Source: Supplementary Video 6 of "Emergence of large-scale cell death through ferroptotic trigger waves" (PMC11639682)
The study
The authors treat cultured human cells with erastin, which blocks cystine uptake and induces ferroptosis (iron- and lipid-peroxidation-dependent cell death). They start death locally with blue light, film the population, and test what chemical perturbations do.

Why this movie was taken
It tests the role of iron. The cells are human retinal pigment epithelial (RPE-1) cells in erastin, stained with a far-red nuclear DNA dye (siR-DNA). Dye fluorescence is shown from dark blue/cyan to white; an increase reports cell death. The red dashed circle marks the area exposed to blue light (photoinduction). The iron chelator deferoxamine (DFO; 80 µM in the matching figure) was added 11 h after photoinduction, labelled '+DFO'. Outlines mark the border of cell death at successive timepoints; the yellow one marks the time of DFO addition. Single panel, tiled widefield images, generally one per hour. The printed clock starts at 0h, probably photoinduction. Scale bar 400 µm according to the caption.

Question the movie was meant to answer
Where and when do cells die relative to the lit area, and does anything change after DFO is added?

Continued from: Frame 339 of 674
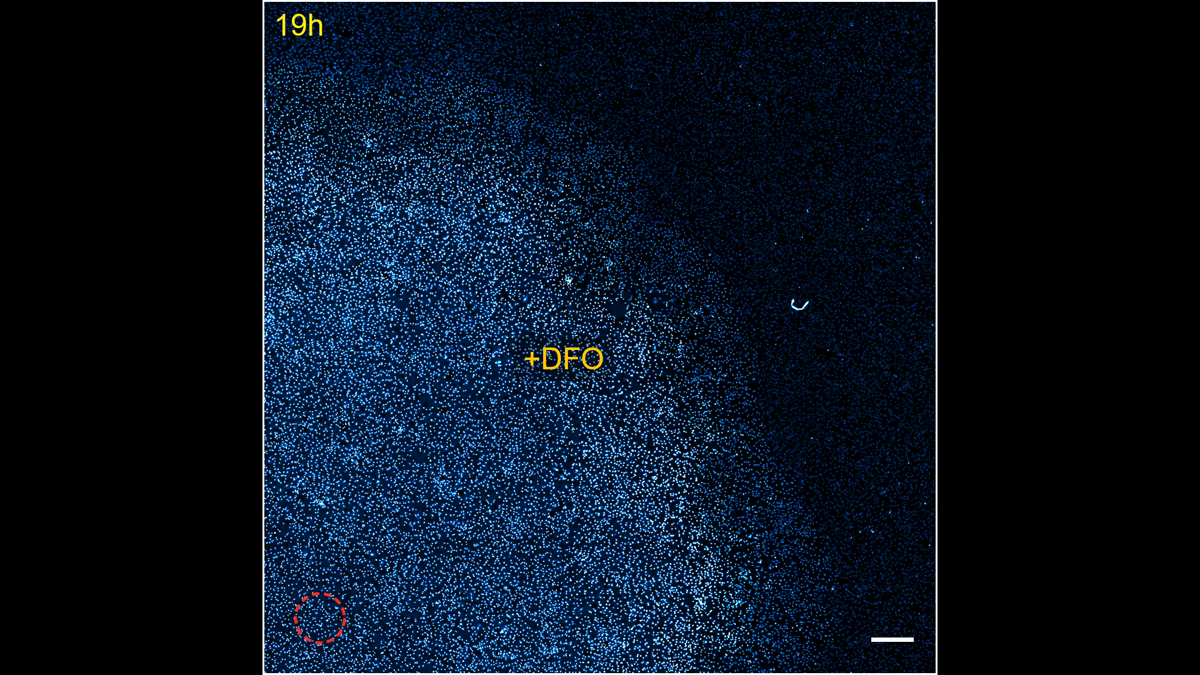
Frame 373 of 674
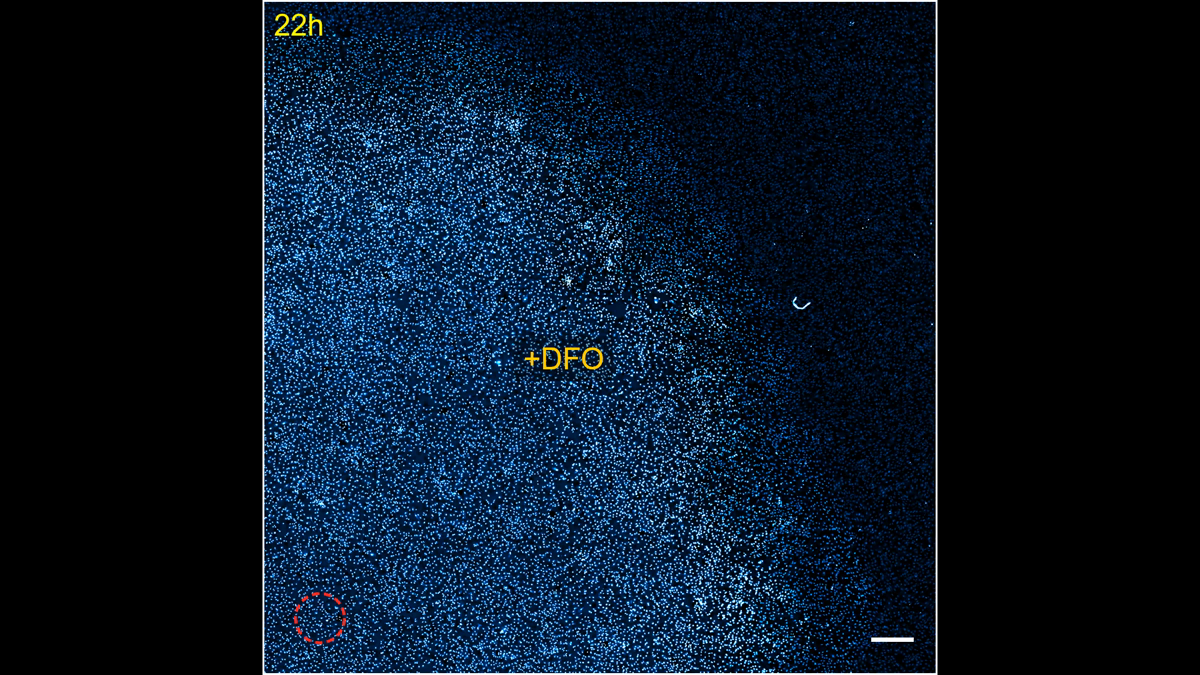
Eleven hours after DFO, the cells are still passing death outward at the reduced pace. The edge of rising siR-DNA recruits another 0.25-0.45 mm in three hours (about 0.1-0.15 mm per hour), reaching roughly 4.9-5.5 mm beyond the lit patch. Over the 11 h since DFO the wave has gained about 1.6-2.2 mm, against 3.3 mm in the 11 h before.

Committed cells keep completing their death: fully bright nuclei now reach about 4.5 mm in the upper sector, and the late-maturing flank fills in with small bright clusters. The intermediate band stays about 0.7 mm wide, so recruitment and completion have slowed together.

Slow DFO entry alone no longer explains the persistence. More probably, residual reactive iron still lets peroxidation cross threshold, only later. A merely waning diffusible messenger should keep decelerating, so the near-steady pace favours a weakened relay. Cells far ahead form no foci despite prolonged erastin, so they probably still depend on a neighbour's trigger.

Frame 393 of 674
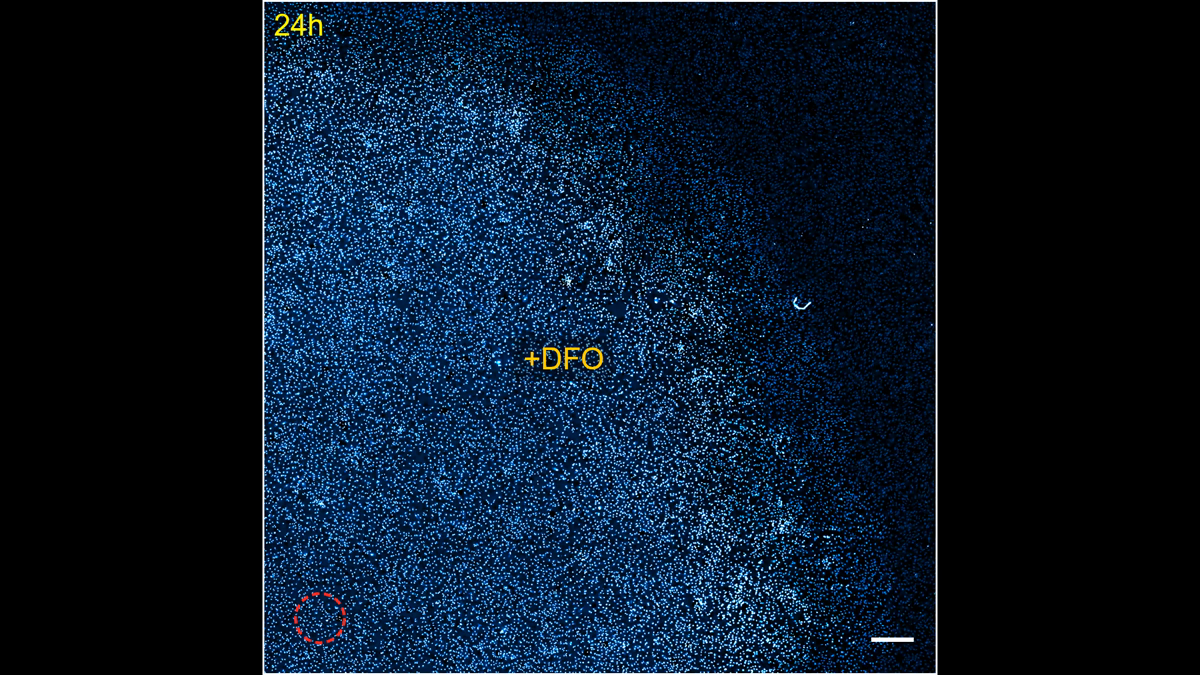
Thirteen hours after DFO, the slowed relay is still running: the edge of rising siR-DNA recruits another 0.2-0.3 mm of cells in two hours (about 0.1-0.15 mm per hour), to roughly 5.2-5.7 mm beyond the lit patch. Committed cells keep completing their death behind it, most clearly in the upper sector, where bright nuclei now reach about 4.8-4.9 mm, and in the lateral sector, where new bright clusters fill in. Both zones move outward in each hour, so this is ongoing propagation rather than only late staining of cells triggered earlier.

Chelation has probably lowered the wave's gain without taking it below the level needed to trigger the next cell. In simple trigger-wave models, speed scales with the square root of the local amplification rate, so running at about 40% of the pre-drug speed could reflect a peroxidation feedback cut to roughly one-sixth. That is only a guess, since siR-DNA reports neither iron nor peroxides, and the front could have slowed for other reasons.

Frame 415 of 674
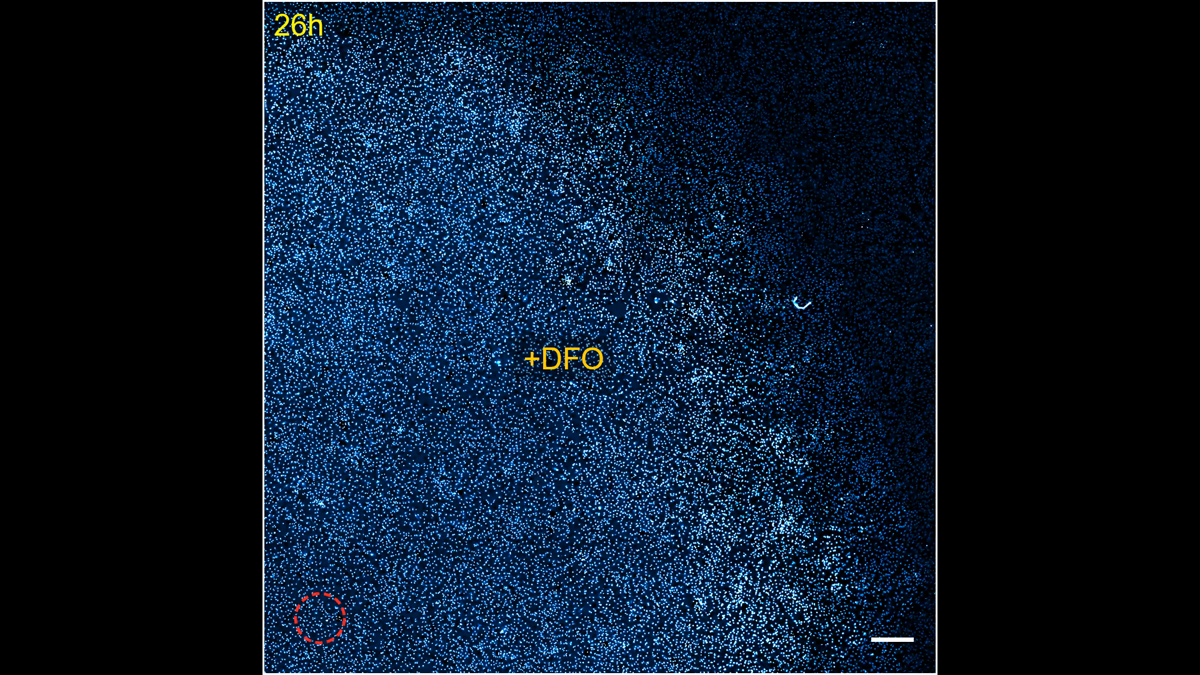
Fifteen hours after DFO, the slowed relay is still handing death from cell to cell. The edge of rising siR-DNA recruits roughly another 0.2-0.35 mm of cells in two hours, within error of the recent 0.1-0.15 mm per hour, to about 5.4-5.9 mm beyond the lit patch. The lateral front now nears the border of the imaged sheet, so its speed is harder to judge.

Behind it, cells that were intermediate at 24 h complete their death: along the diagonal, bright nuclei now reach about 5.1 mm, and lateral clusters fill in patchily. That patchiness probably reflects neighbours differing in residual iron or antioxidant reserve, so they cross threshold at different times.

The cells dying now were alive and bathed in DFO for many hours before the front reached them. Their death fits incomplete iron restriction at this dose, perhaps because ferritin or lysosomal stores, or iron released by dying neighbours, replenish the reactive pool. This movie measures neither iron nor peroxides.

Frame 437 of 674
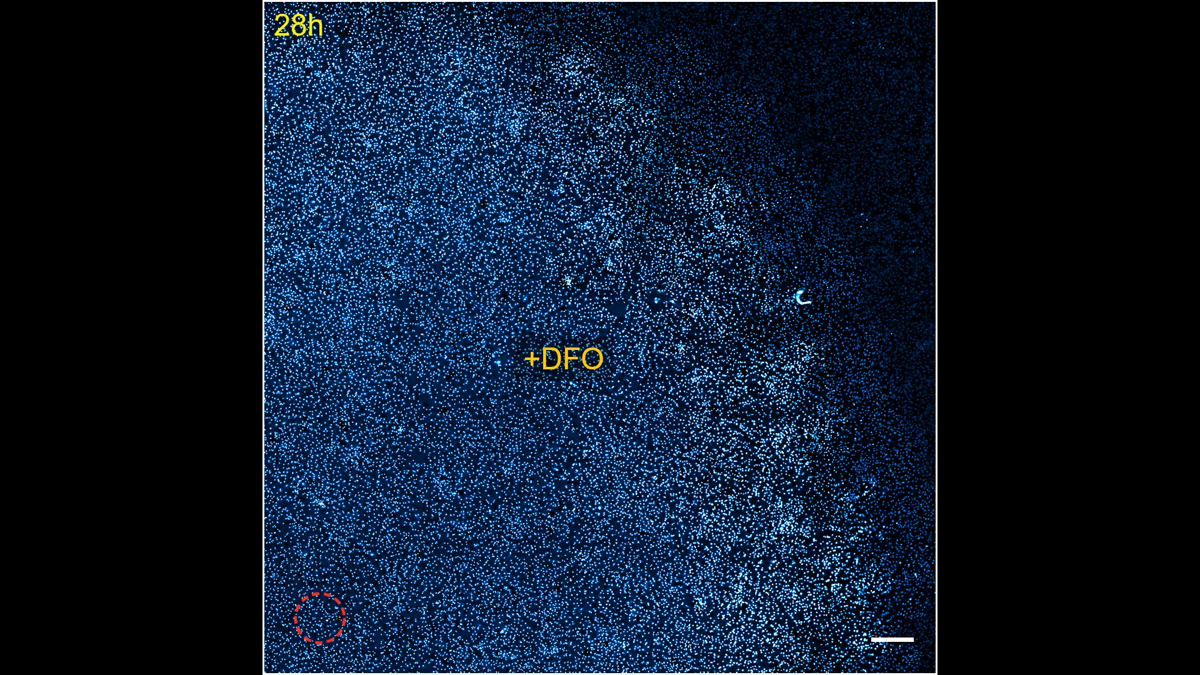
Seventeen hours after DFO, the cells are still relaying death, and many of those caught in the intermediate state now complete it in local bursts. Clusters of a few hundred microns become fully siR-DNA-bright by 27 h in the upper and diagonal sectors, then widen and partly merge by 28 h. Bright nuclei now reach about 5.1-5.5 mm from the lit patch, a gain of roughly 0.2-0.4 mm in two hours. The faint outer edge gains perhaps 0.2-0.3 mm, to about 5.6-6.1 mm, though brightness steps between image tiles blur it and the lateral front is leaving the field.

The first rise spreads fairly smoothly but completion is patchy, so these may be separable steps: an early membrane or chromatin change, then rupture once a neighbourhood's remaining defences fail together. Local coupling among peroxidizing cells, or regional differences in density or iron, could synchronize them. Completion is keeping pace with recruitment, so there is still no sign that the chelator is arresting the wave.

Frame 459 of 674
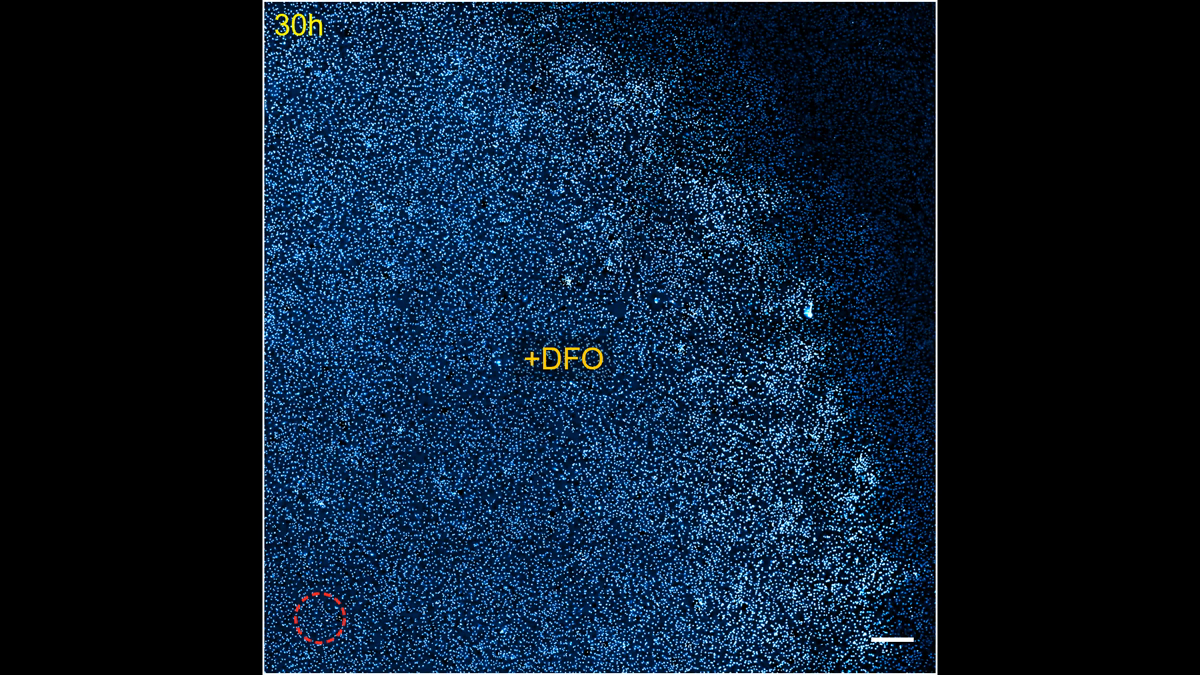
Nineteen hours after DFO, death is still being relayed slowly, and groups of intermediate cells complete it in bursts out of step with their neighbours. In the lateral sector, a compact island of closely packed nuclei, about 0.2 mm across, is intermediate in siR-DNA at 28 h, like most cells at the same distance from the lit patch and dimmer only than a small dying group beside it. It brightens by 29 h and by 30 h is far brighter than most of the cells around it, including some nearer the origin.

The island therefore finishes early: about 4 h after its first rise, while cells on most of its sides are still intermediate after 5 h or more. Close packing does not protect these cells. In other epithelial cells, cell contact can lower ferroptosis sensitivity through Hippo-YAP signalling (PMC8717939); here packed neighbours may instead share a trigger more strongly, though that is a guess from one island.

Fully bright nuclei now reach about 5.4-5.9 mm from the lit patch along the diagonal and upper sectors, a gain of 0.2-0.3 mm in two hours. The faint leading edge lies beyond 6 mm and has reached the lateral border of the field, so recruitment there can no longer be timed. Iron chelation has probably delayed commitment without breaking the relay.

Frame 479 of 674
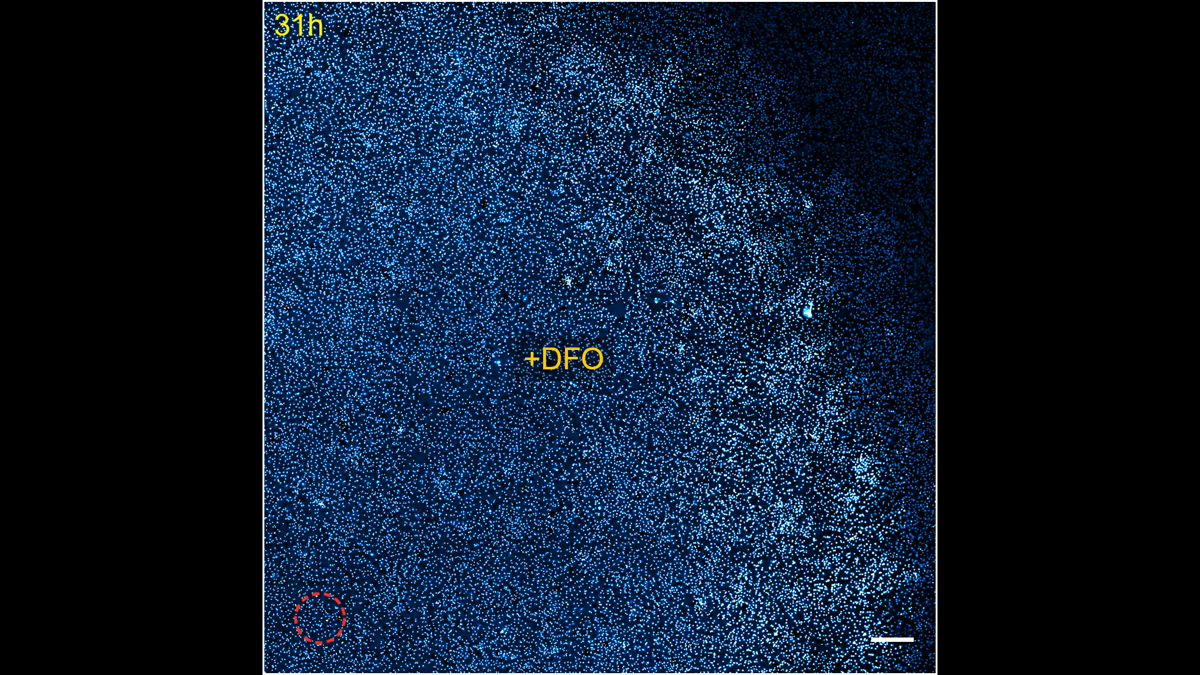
The slowed relay is still running twenty hours after DFO, and over this hour the main change is that already affected cells finish dying. In the diagonal sector, a tight knot of nuclei under 0.1 mm across becomes siR-DNA-bright about 5.8 mm from the lit patch. It lies at the tip of an adjoining zone where intermediate nuclei also brighten, so it probably belongs to the wave rather than to a separate spontaneous focus. Elsewhere the bright edge gains at most about 0.1 mm, in line with the recent pace.

Faintly raised nuclei now extend to roughly 6.1-6.3 mm along the diagonal, though tile shading makes an hourly gain uncertain. Cells in the far corner remain at baseline after at least 31 h in erastin, which further supports their dependence on a neighbour's trigger. Residual reactive iron is probably enough to sustain slow peroxidation, with local differences setting which cells cross first.

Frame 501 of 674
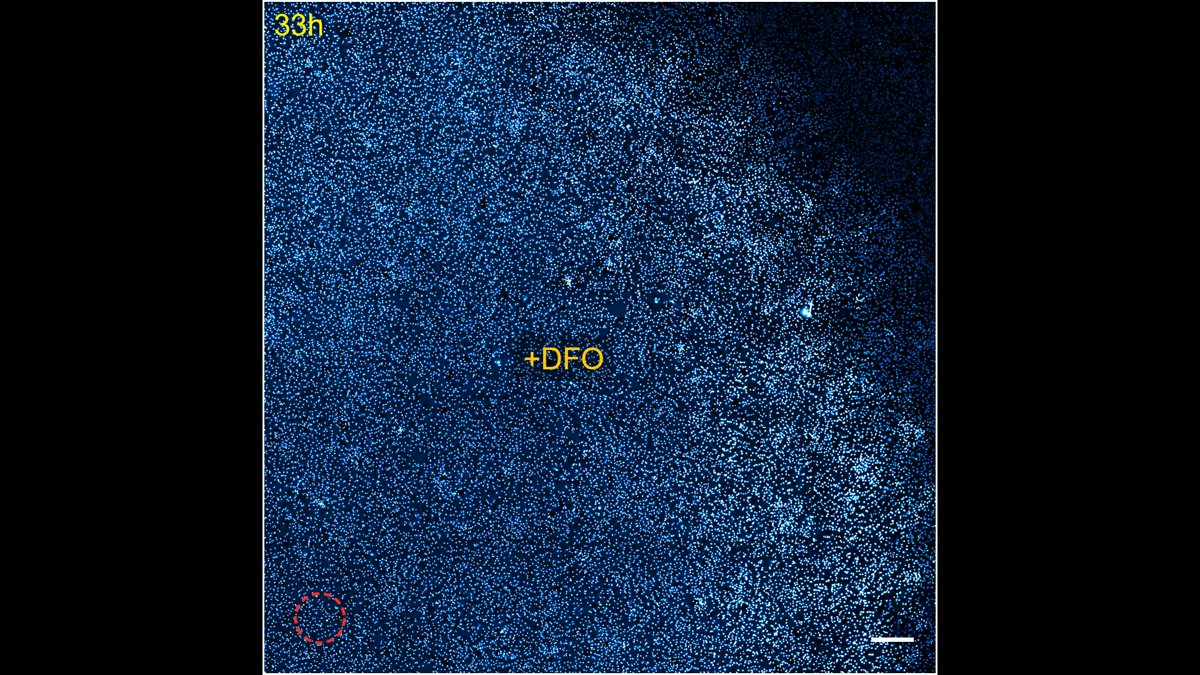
Twenty-two hours after DFO, the slowed relay continues, and cells already in the intermediate state finish dying in an order that no longer strictly follows distance from the origin. In the lateral sector, a cluster of nuclei 0.2-0.3 mm across begins to brighten in siR-DNA by 32 h and is nearly fully bright by 33 h, about 0.3-0.4 mm ahead of the continuous bright edge. The cells between are still intermediate, so the early rise had already passed through and this is probably not a spontaneous focus. Smaller groups do the same in the diagonal sector, while the main bright edge gains only about 0.1-0.2 mm.

This supports two separable steps: a neighbour's signal starts the process, then local iron, antioxidant reserve or cell contact sets when each group completes it. Partial chelation probably widens those differences by leaving cells closer to threshold. Cells in the far corner stay at baseline, and tile shading still hides any small gain by the faint outer edge.

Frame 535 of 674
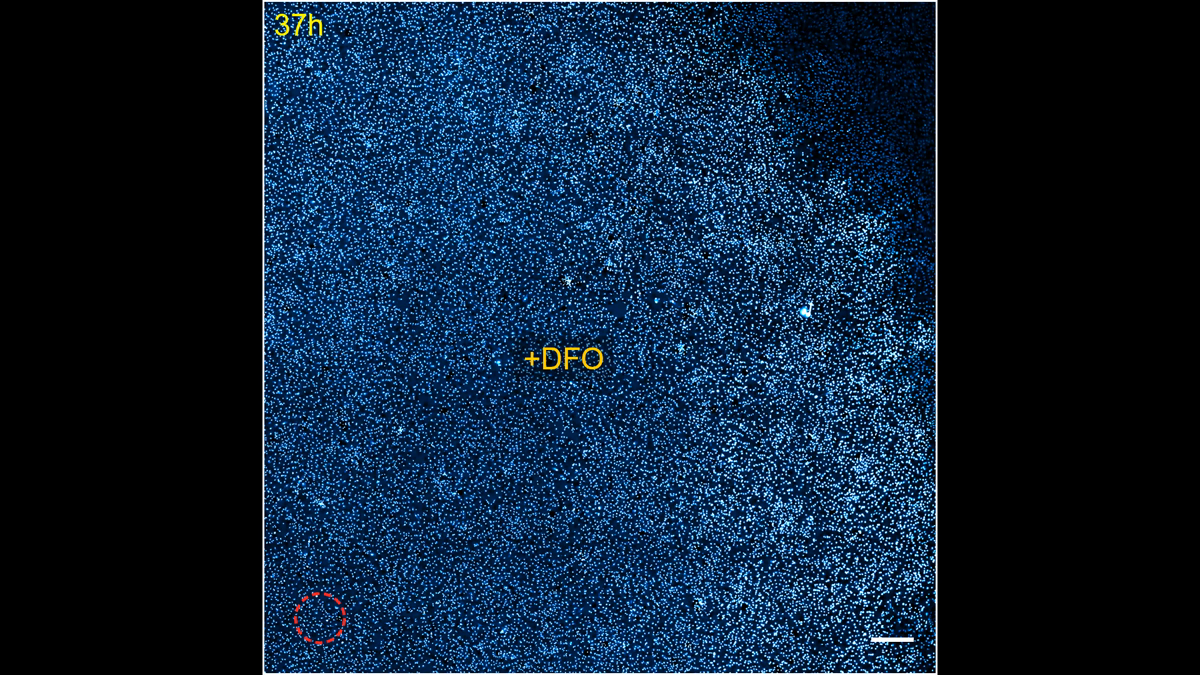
The cells that lagged behind early-maturing groups are now dying too, so the ragged edge closes up as the slowed relay runs on 26 h after DFO. In the lateral sector, the intermediate cells behind the island that finished early at 33 h become siR-DNA-bright within about two hours, merging it into the continuous dead zone. In the diagonal sector, short strings and clusters of nuclei brighten by 34-35 h, then the cells between them fill in by 36-37 h to form a patch several hundred microns wide.

Fully bright nuclei now reach about 6.2-6.5 mm from the lit patch, a gain of roughly 0.4-0.5 mm in 4 h, close to the recent pace. The skipped cells were therefore delayed, not resistant: neighbours probably share a trigger but cross threshold hours apart under partial chelation. Faintly raised nuclei extend to nearly 7 mm along the diagonal, so recruitment is still running ahead of completion. Farthest-corner cells remain at baseline after at least 37 h in erastin, with no separate foci.

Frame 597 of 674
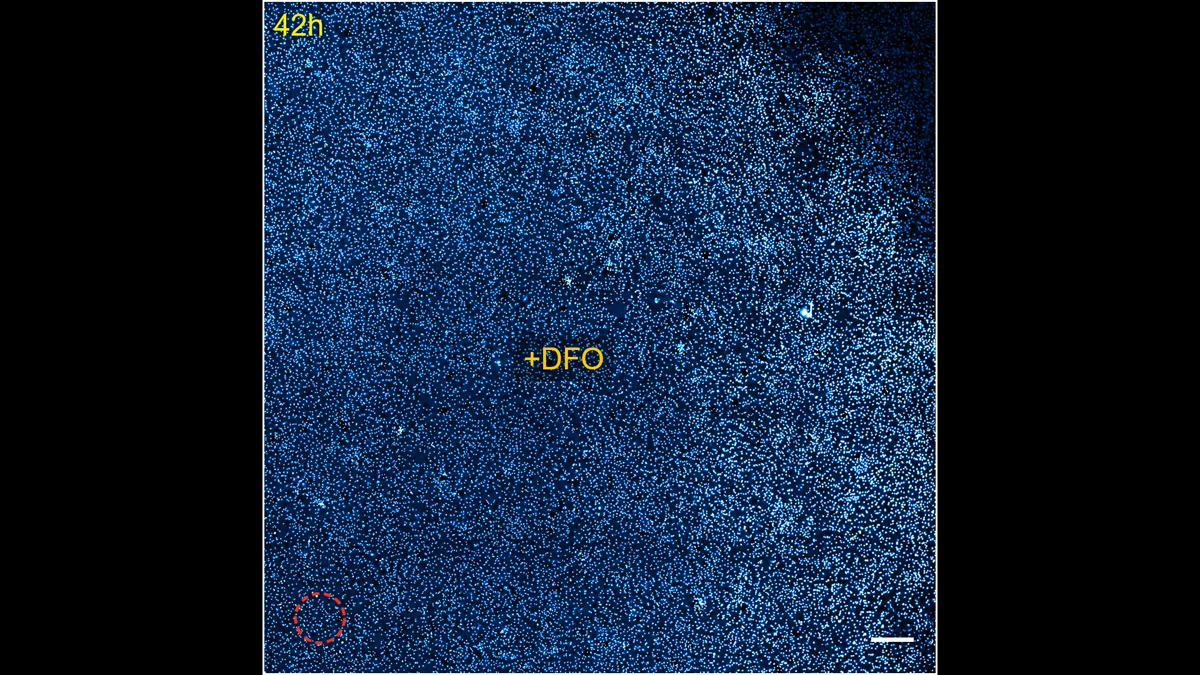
Thirty-one hours after DFO, the slowed relay still brings new cells to completed death, but unevenly. In the upper sector, nuclei that were only intermediate at 37 h brighten in siR-DNA from about 39 h and form a fully bright patch several hundred microns wide by 41-42 h. This extends completed death there by about 0.3-0.5 mm in 5 h, to roughly 6.5-6.8 mm from the lit patch. The compact bright zone along the diagonal gains only about 0.1-0.2 mm, while the lagging pocket beside it, near the lateral border, fills in patchily.

Between these zones, dim nuclei rise to intermediate levels, so recruitment appears to continue as well as completion. Residual iron probably still sustains peroxidation, with local reserves setting each group's delay. The diagonal's pace, below the earlier 0.1 mm per hour, could mean further weakening or simply a slow neighbourhood; tile shading there prevents a firm choice. Cells in the farthest corner remain at baseline, without separate foci, after at least 42 h in erastin.

